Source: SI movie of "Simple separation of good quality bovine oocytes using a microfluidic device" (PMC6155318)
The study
The authors built a transparent PDMS device meant to sort in vitro matured bovine oocytes, stripped of their cumulus cells, by how fast they sink in a hypertonic 0.3 M sucrose buffer. Oocytes enter in the upper half of a separation channel (700 µm wide, 1 mm high, 10 mm long) and are carried along while sinking. The channel end is divided into an upper and a lower outlet, each connected to a reservoir. Upper and lower refer to height in the device.

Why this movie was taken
The text cites it for the run at 120 µL/min, one of four flow rates tested (90 to 180 µL/min); stated residence time in the channel is 3.5 s. Unstained oocytes, apparently stereomicroscope view, single panel. The view appears to be the channel end (left) splitting into two outlet branches (right), probably seen from above; which branch is the upper outlet is not labelled. No clock or scale bar; frame interval not stated.

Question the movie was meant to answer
How do oocytes travel through the device at this flow rate, and which outlet does each one enter?

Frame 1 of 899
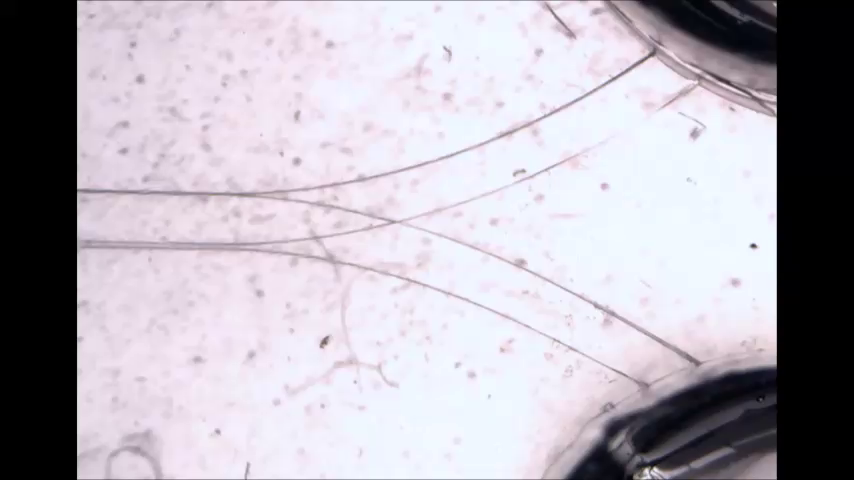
The cells under test are in vitro matured bovine oocytes, stripped of their cumulus: each is a large, lipid-rich cell inside a zona pellucida, typically about 150 µm across in cattle. In 0.3 M sucrose an oocyte loses water, because the sugar passes the zona but hardly crosses the plasma membrane; the cytoplasm shrinks and becomes denser. Sinking speed then depends on the cell's size and its excess density over the buffer, which reflect its water, lipid and protein content and how readily its membrane lets water out. How well that reports developmental quality is a separate question, which this movie cannot settle.

Flow carries each oocyte along while gravity pulls it down. If the outlets divide at mid-height, an oocyte entering just above that level need hardly sink to reach the lower one, whereas one entering near the ceiling must drop almost half a millimetre in 3.5 s, very roughly 140 µm/s. Starting height therefore matters as much as sinking speed. The outlet reports a cell's height at the split, which this apparent top view cannot show directly. The two branches overlap where they begin, as expected if they are stacked.

No oocyte is recognisable yet: neither channel nor branches hold a round body about a fifth of the channel's width. The scattered specks, mostly outside the walls, are probably debris. Sorting has not visibly begun here.

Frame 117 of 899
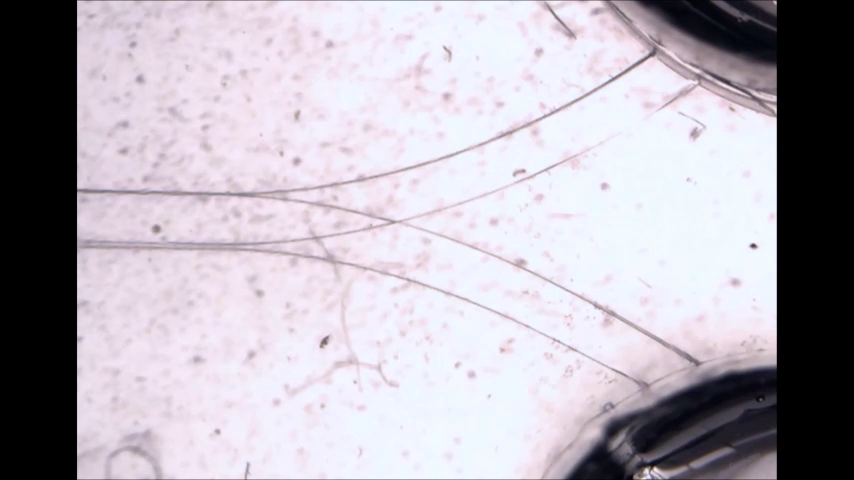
The first oocyte has been carried through and routed: it came down the channel, took the branch curving to the left of the flow, and had reached the edge of the left reservoir before a second oocyte followed into the channel. Each is a compact, dark disc spanning about a sixth of the channel width, roughly 110 µm to its blurred edge. That fits lipid-rich ooplasm scattering light, with the clear zona unresolved.

The first oocyte travelled nearer the channel's right-hand wall yet entered the left-curving branch, so being on the right-hand side does not commit a cell to the right branch. This is compatible with stacked outlets that select by height, though whether this branch is the upper one remains unknown.

In the channel it covered about 0.12 mm per frame, or roughly 3.5 mm/s if recording was near 30 frames/s. That is a little above the stated 2.9 mm/s mean, as expected for a cell carried away from the walls. Its pace in the branch was at most about a third higher; each picture is repeated for an uneven number of frames, so this need not be a real acceleration. The second oocyte has not yet reached the split.

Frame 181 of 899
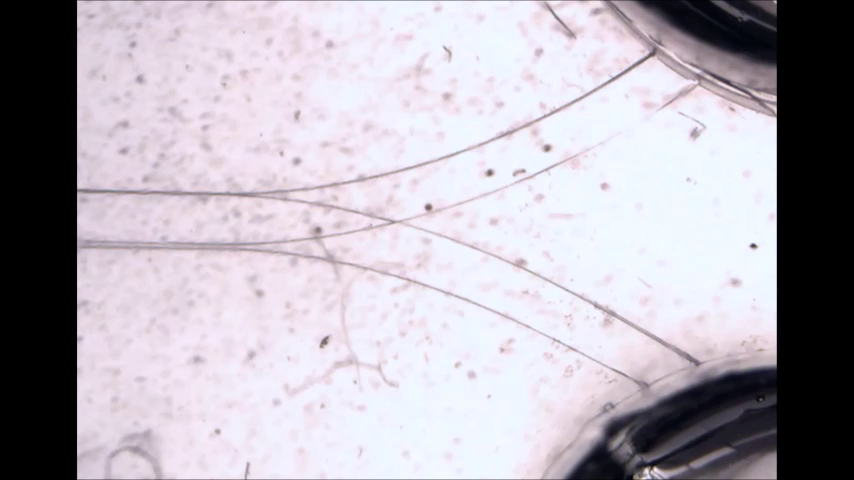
Three more oocytes have been routed into the left-curving branch, making four of four so far; a later arrival sits where the branches overlap, still unassigned. If the outlets are stacked, the routed cells probably reached the split on the same side of its divider, whether that is above or below.

The oocytes do not travel equally. The second slowed near the split and now hugs the branch's right-hand wall, with its centre under 0.1 mm away, moving at roughly a quarter of the speed of the next two, which overtook it where the left branch separates. Those two run about 0.25 mm from that wall. Slow fluid and perhaps contact at the side wall can explain the difference, though an unseen floor or ceiling could add to it. The slow cell's speed therefore does not measure its sinking rate. Most of its delay came after outlet choice began, so it says little about sorting.

All the oocytes also slow and speed up together, suggesting pulsating flow or uneven frame timing rather than differences between cells. The first oocyte's apparent acceleration into the branch may have had the same cause.

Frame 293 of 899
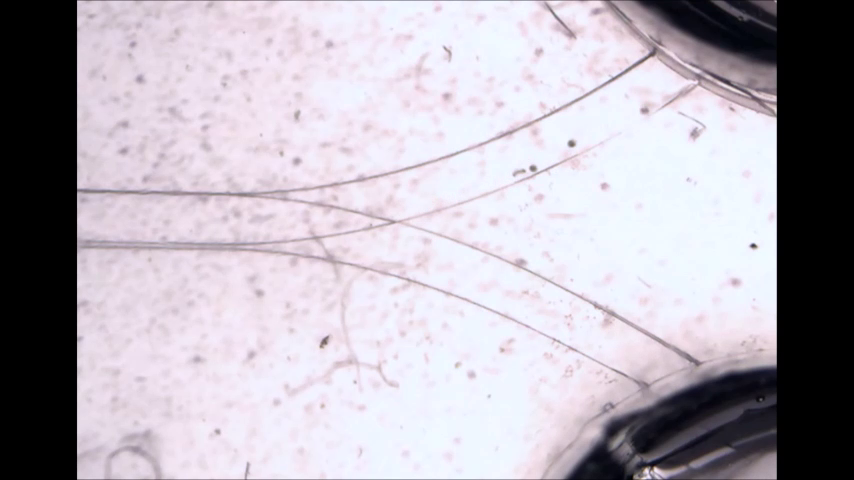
The device now separates oocytes: the fifth, waiting at the overlap in the last note, became the first to take the right-curving branch and crossed most of it before disappearing toward its reservoir. The sixth and seventh followed and went left, making six left to one right.

The fifth and its two followers entered the split in nearly the same sideways position, less than an oocyte's width apart, yet took different outlets. This strengthens the case that height decides. The fifth probably arrived on the other side of the divider, through a different sinking speed or simply a different starting height, which this view cannot distinguish. It too slowed in the overlap, to about half the pace of the cell behind it, before turning right and regaining about two-thirds of channel pace, so slowing at the split is not confined to left-going cells.

The sixth oocyte repeated the second's behaviour: it slowed at the split, then crept beside the left branch's right-hand wall at about a third of the seventh's speed, and the seventh appears to have overtaken it. Such repeats suggest a recurring slow path, perhaps beside that wall or along the divider, rather than one abnormal cell. The second oocyte is only now nearing its reservoir.

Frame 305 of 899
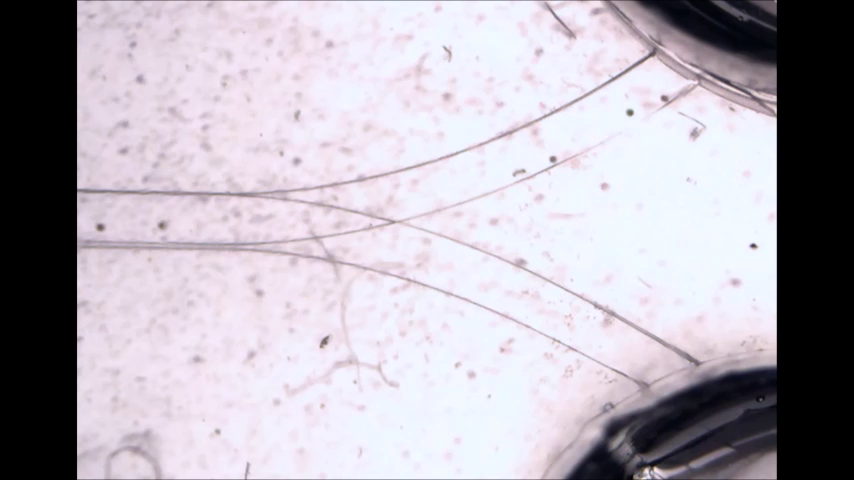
No new outlet choice has been made, so the tally stays at six left and one right, but two more oocytes, the eighth and ninth, have come down the channel toward the split. They travel about 0.8 mm apart on nearly the same line, slightly right of the midline, so their outlets will again test whether sideways position matters.

The interval also helps explain the shared stop-and-go motion. Every oocyte held exactly still for several frames, then jumped together. The seventh's average advance across the pause and jump matched its pace just before, which points to repeated images in the recording. A true flow stall would not recover the lost distance, so the earlier idea of pulsating flow is now weaker.

Relative speeds survive this artefact: the sixth and second still advance at about a third of the seventh's rate. The slow path therefore persists from mid-branch almost to the reservoir, probably in slow fluid near a wall, floor or ceiling.

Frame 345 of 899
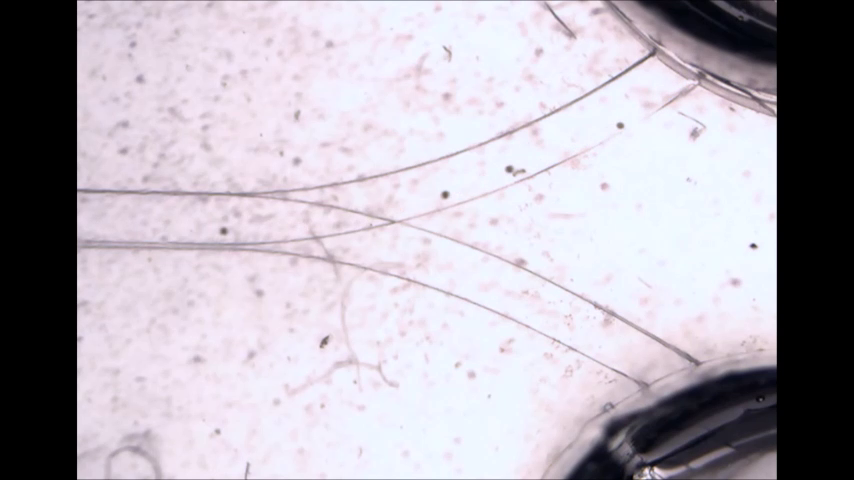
The device sends the eighth and ninth oocytes left, making eight left and one right, while a tenth follows in the channel, still unassigned. Both kept right of the midline before entering the left-curving branch, so being on that side again failed to predict their outlet.

The pair passed the split about 0.8–0.9 mm apart, so they were carried at nearly equal speed. That fits similar flow paths, but not necessarily equal sinking rates. The tenth, still in the channel, matches their pace in the branch, so the first oocyte's apparent speeding-up was probably a frame-timing artefact rather than faster branch flow.

The sixth still creeps along, covering about a fifth of the pair's distance. The ninth kept its speed with its centre only about 0.18 mm from the same wall, so the slow cell is probably closer still to that wall, or near the floor or ceiling. The seventh caught up with the slow second at the reservoir mouth and both passed its edge. There oocytes almost stop: at least one dark body is still visible at the rim, moving at less than a tenth of branch pace. The flow probably spreads out and slows as it enters the wide reservoir.

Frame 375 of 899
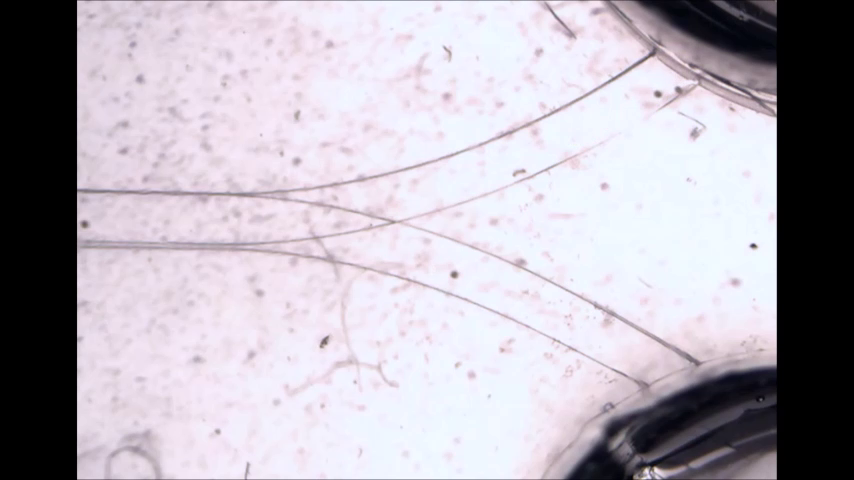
The device routes a second oocyte, the tenth, into the right-curving branch, so the tally is now eight left and two right. It entered the split right of the midline, as the left-going eighth and ninth had done, then crossed the outer wall of the left branch without deflection. Crossing that wall is possible only if the branches lie at different heights there, so the stacked-outlet reading gains support.

The tenth and ninth travelled almost the same distance, about 3 mm, in different branches. Flow therefore probably divides fairly evenly, and the oocytes' uneven tally more likely reflects their heights than stronger flow to the left. Whether those heights reflect sinking speed or starting position remains open.

The sixth covered only about 0.9 mm and appears to have been overtaken by the eighth at the reservoir mouth. Persistent creeping has so far appeared only in the left branch, since the right-going fifth slowed at the split but partly recovered; two right-going cells are too few to compare. An eleventh oocyte is entering the view, unassigned.

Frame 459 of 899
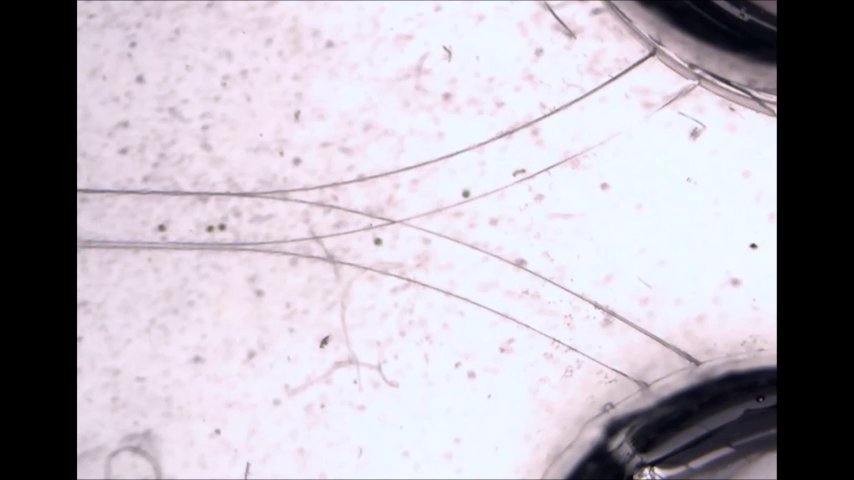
The device sends the eleventh, twelfth and thirteenth oocytes left and the fourteenth right, making eleven left and three right. The thirteenth and fourteenth came down the channel within about 0.02 mm of the same line, right of the midline, yet parted at the split. The fifth and sixth were matched as closely and also parted, so a second such pair now points to height.

The thirteenth slowed to under half the fourteenth's pace as it entered the left branch, with its centre under 0.1 mm from the right-hand wall, and it has not recovered: it still runs at about 40% of the pace of the cells upstream. The fourteenth has meanwhile slowed too, to about half their pace, although it enters its branch about 0.3 mm from either side wall. Side-wall drag can account for the thirteenth but hardly for the fourteenth. Both may have skimmed the divider, where flow is slow, which would mean they arrived close to the dividing height.

The eleventh and twelfth entered 0.3 mm apart, drew almost level in the left branch, then separated, so one probably overtook the other. The tenth moved at about three-quarters of their channel speed, so milder slowing also occurs in the right branch.

Three more oocytes, two nearly touching, are unassigned; such close neighbours may disturb each other's sinking.

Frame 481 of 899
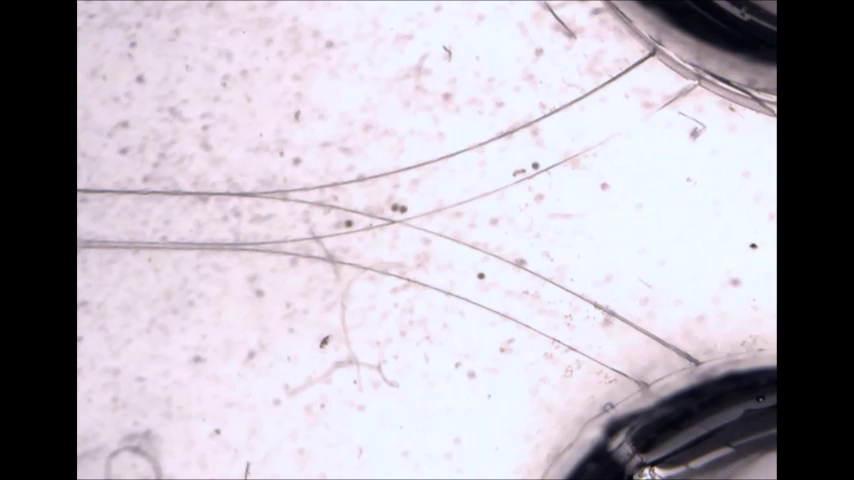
The device sends the close pair, the fifteenth and sixteenth oocytes, left together, making thirteen left and three right; the seventeenth, still in the overlap, is unassigned. The pair stayed a little over one diameter apart through most of the split, then closed to about contact as both entered the branch, so the trailing cell gained slightly on its leader at the end. Slightly different flow layers could cause this, and the cells need not be sticking together. Neighbouring spheres generally sink faster than isolated ones, so their shared outlet is not two independent tests of single-cell sinking.

The pair and the seventeenth each covered about 2.4 mm, against about 1.4 mm for the fourteenth in the right branch and 1.0 mm for the thirteenth in the left. Marked slowing therefore occurs in both branches, weakening any link between slow travel and the left outlet. Both slow cells probably sit in slower fluid near a wall, floor or ceiling, though their heights remain unseen.

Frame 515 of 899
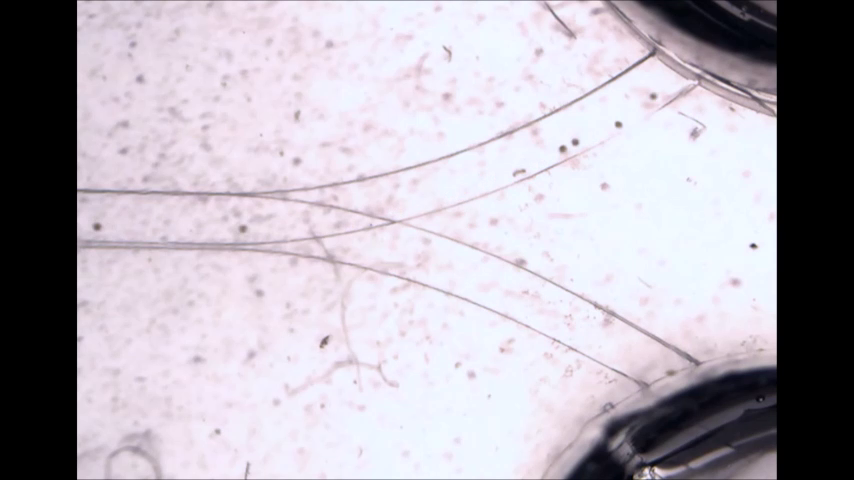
The device sends the seventeenth oocyte left, making fourteen left and three right; the eighteenth, where the channel begins to divide, and the nineteenth, 1.9 mm behind, are unassigned.

The close pair did not stick together. The two drew level, then separated by about 1.2 mm; the faster, probably the former trailing cell, overtook the thirteenth. Over the interval it covered about 3.7 mm, against 2.5 mm for its partner, 3.0 mm for the seventeenth and 1.2 mm for the thirteenth. Different flow layers explain this better than a lasting bond between zonae.

Oocytes keep sinking after the split, so the thirteenth, now at about a third of the fastest cell's pace, may be settling toward its branch floor. The fourteenth regained speed and appears to have reached the right reservoir mouth, about 2.8 mm on, so its marked slowing was temporary, as the fifth's partly was. Sinking away from a ceiling could explain that, hinting that right is the lower outlet, but sideways drift is equally possible.

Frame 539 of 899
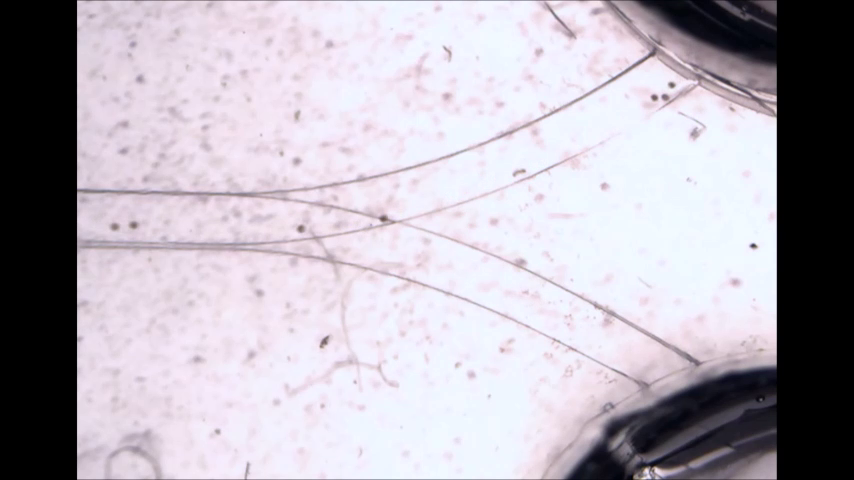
The device appears to send the eighteenth oocyte left, making fifteen left and three right. Its centre lies on the right branch's outer wall and its path follows the left branch's right-hand wall. The nineteenth is in the overlap, unassigned, and two newcomers follow about 0.25 mm apart.

The eighteenth repeats the slow entry of the second, sixth and thirteenth: it matched the nineteenth in the channel, then fell to about 40% of its pace. Slowing that begins at the split fits contact with the divider or drag at the side wall better than later settling onto the branch floor. If the divider is responsible, these oocytes arrived near the dividing height, so small differences in sinking or starting height could have changed their outlet.

The thirteenth still crept, covering 0.7 mm against the seventeenth's 1.4 mm. The close pair's slower member apparently overtook it, after its partner had disappeared toward the left reservoir.

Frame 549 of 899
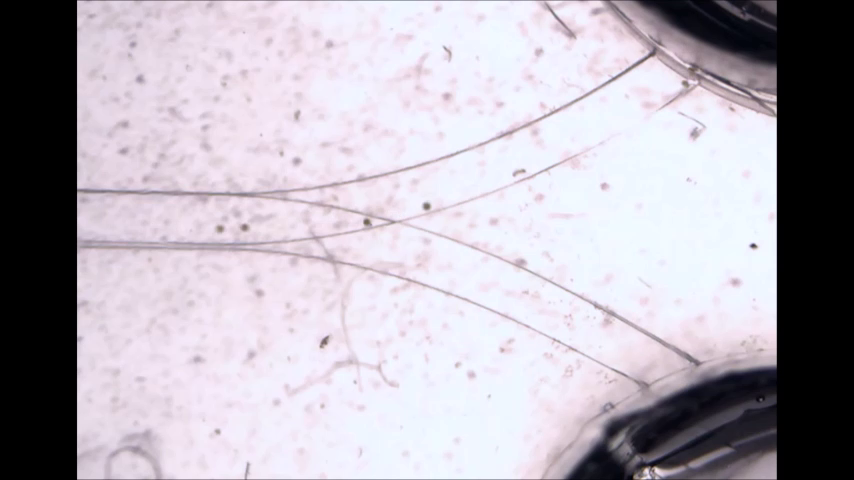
The device now confirms the eighteenth oocyte as left-going: it has cleared the right branch's outer wall and lies wholly in the left branch. The tally stays at fifteen left and three right, with the nineteenth still unassigned near the end of the overlap.

The nineteenth slowed inside the overlap, close to the left branch's right-hand wall. Its pace fell from about 85% to half that of the two newcomers behind it, which still run freely down the channel. Because all the oocytes share any frame-timing artefact, this is real slowing. It probably reflects slow fluid beside the divider or side wall, but the fourteenth slowed before going right, so it does not predict an outlet.

The eighteenth stays at about 40% of the newcomers' pace. The newcomers drifted only from 0.25 to 0.33 mm apart. At the left reservoir mouth, a faster oocyte, probably the seventeenth, apparently overtook the slow thirteenth; cells that pass the edge there slow to a crawl against the dark rim, where their identities are lost.

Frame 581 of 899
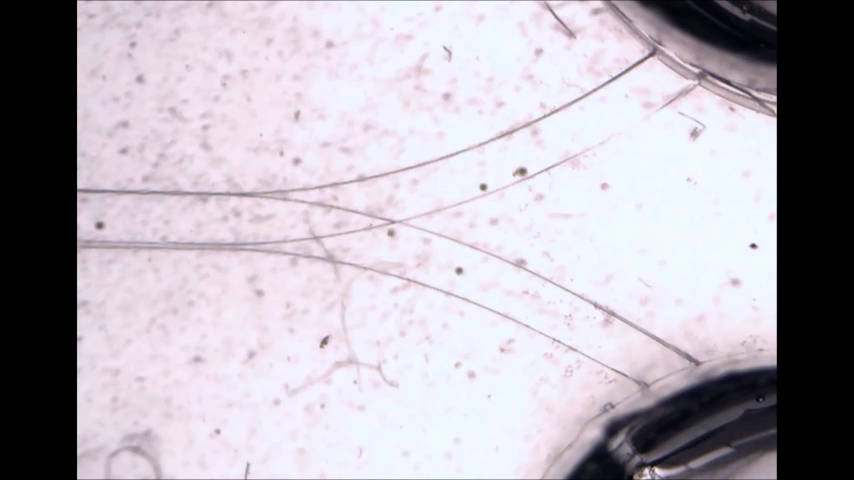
The device sends the nineteenth oocyte left, and both newcomers, the twentieth and twenty-first, right, making sixteen left and five right. These are the first consecutive right-going cells; arriving so close together, they may have influenced each other's sinking, so they are not fully independent tests. A twenty-second oocyte is entering.

The pair travelled together down the channel, then parted at the split. The twenty-first fell to about half its leader's pace, widening their separation from 0.33 to about 1 mm. As it slowed it first veered left, as if following the left branch, then turned right and crossed that branch's outer wall. This brought it from about 0.3 to 0.15 mm from its own branch's left-hand wall, whereas the twentieth kept about 0.35 mm clear of both sides. A cell caught between layers turning opposite ways would be expected to do this, so the twenty-first may have reached the split close to the dividing height. Drag at the divider, and then at the side wall, could both have slowed it.

The nineteenth did not recover, but still advances slightly faster than the eighteenth.

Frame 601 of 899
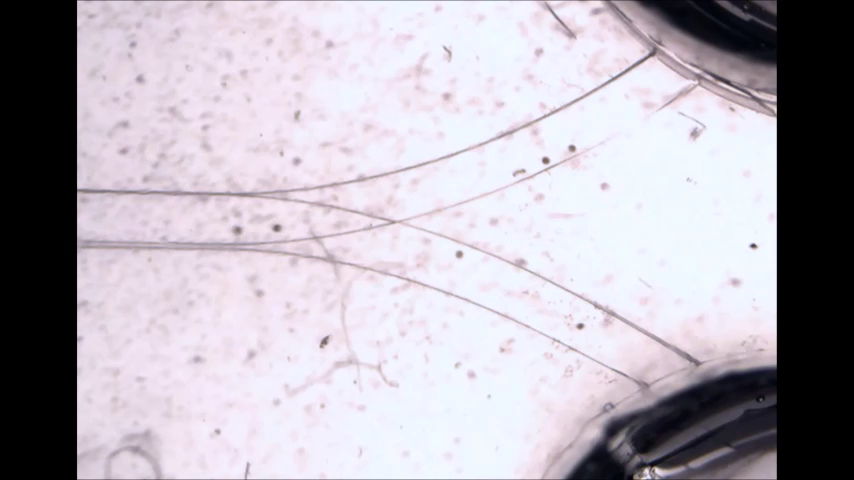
The device makes no new outlet choice, so the tally stays at sixteen left and five right. The twenty-second oocyte is just reaching the overlap and a twenty-third follows it, both unassigned. The leader gained about 6%, widening their gap from 0.4 to just over 0.5 mm. With the follower slightly nearer the right-hand wall, a small difference in flow layer is enough to explain this.

The slow cells stay slow well past the split. The twenty-first covered about 1.0 mm, against 1.8 mm for the twentieth in the same branch and 2.4 mm for the twenty-second in the channel. It still runs about 0.15 mm from its branch's left-hand wall, so side-wall drag may help sustain its slow pace.

In the left branch, the nineteenth (0.9 mm) is gaining on the eighteenth (0.8 mm). Both passed a stationary crescent without deflection, so it is neither an obstacle at their level nor material attached to a zona.

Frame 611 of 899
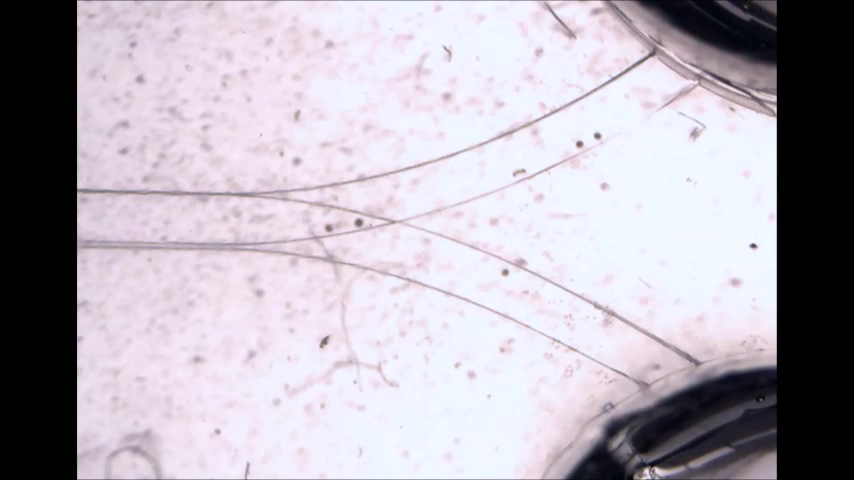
The leading oocyte, the twenty-second, has begun to slow inside the split: it covered 1.1 mm against 1.2 mm for the twenty-third, so their gap shrank from about 0.52 to 0.4 mm and its earlier lead in pace reversed. Slow fluid near the divider or the side wall could explain this, as with the nineteenth. Both are curving gently along the left branch's right-hand wall, so left is their likely route, but both are still in the overlap and the tally stays at sixteen left and five right.

Slow travel is partly reversible. The twenty-first rose from just over 40% to about 54% of the twenty-third's pace while keeping the same 0.15 mm from its branch's left-hand wall. Easing side-wall drag therefore does not explain the gain; a change in height, for example sinking away from the divider, could. The nineteenth keeps gaining on the eighteenth (0.5 against 0.4 mm), so the two now lie about 0.26 mm apart. The twentieth is fading out at the right reservoir mouth.

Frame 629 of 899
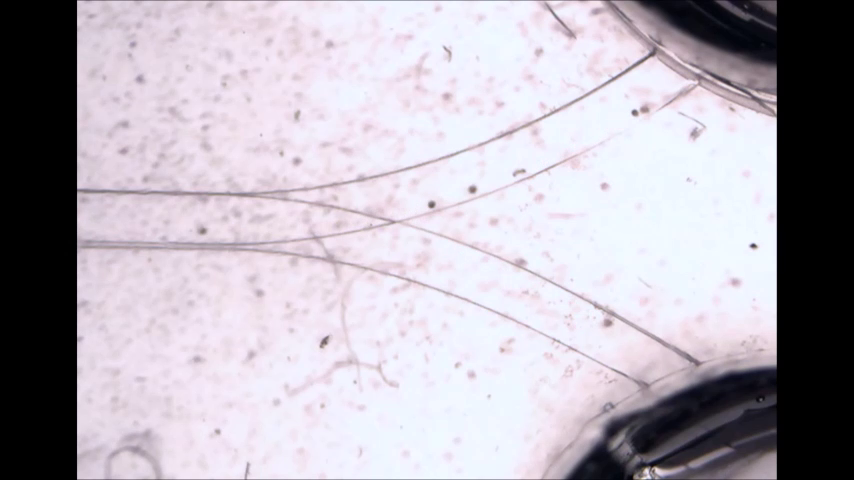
The device sends the twenty-second and twenty-third oocytes left, making eighteen left and five right; a twenty-fourth has entered the channel, right of the midline and unassigned.

The trailing cell repeats its leader's slowing at the split, so the slow zone is fixed in place. Their gap, which had shrunk when the leader slowed first, widened again to about 0.57 mm. Once in the left branch beside its right-hand wall, both run at only 50–60% of the twenty-fourth's pace. Slow fluid near that wall or the divider would explain this.

The twenty-first now keeps pace with this pair, chiefly because they slowed: it still runs at only about 60% of the twenty-fourth's pace.

The nineteenth has almost caught the eighteenth at the left reservoir mouth, about 0.15 mm away in this view, so they may be touching or at different heights. Both run at about 30% of the twenty-fourth's pace, and the eighteenth is fading, probably as it leaves focus or passes the reservoir edge.

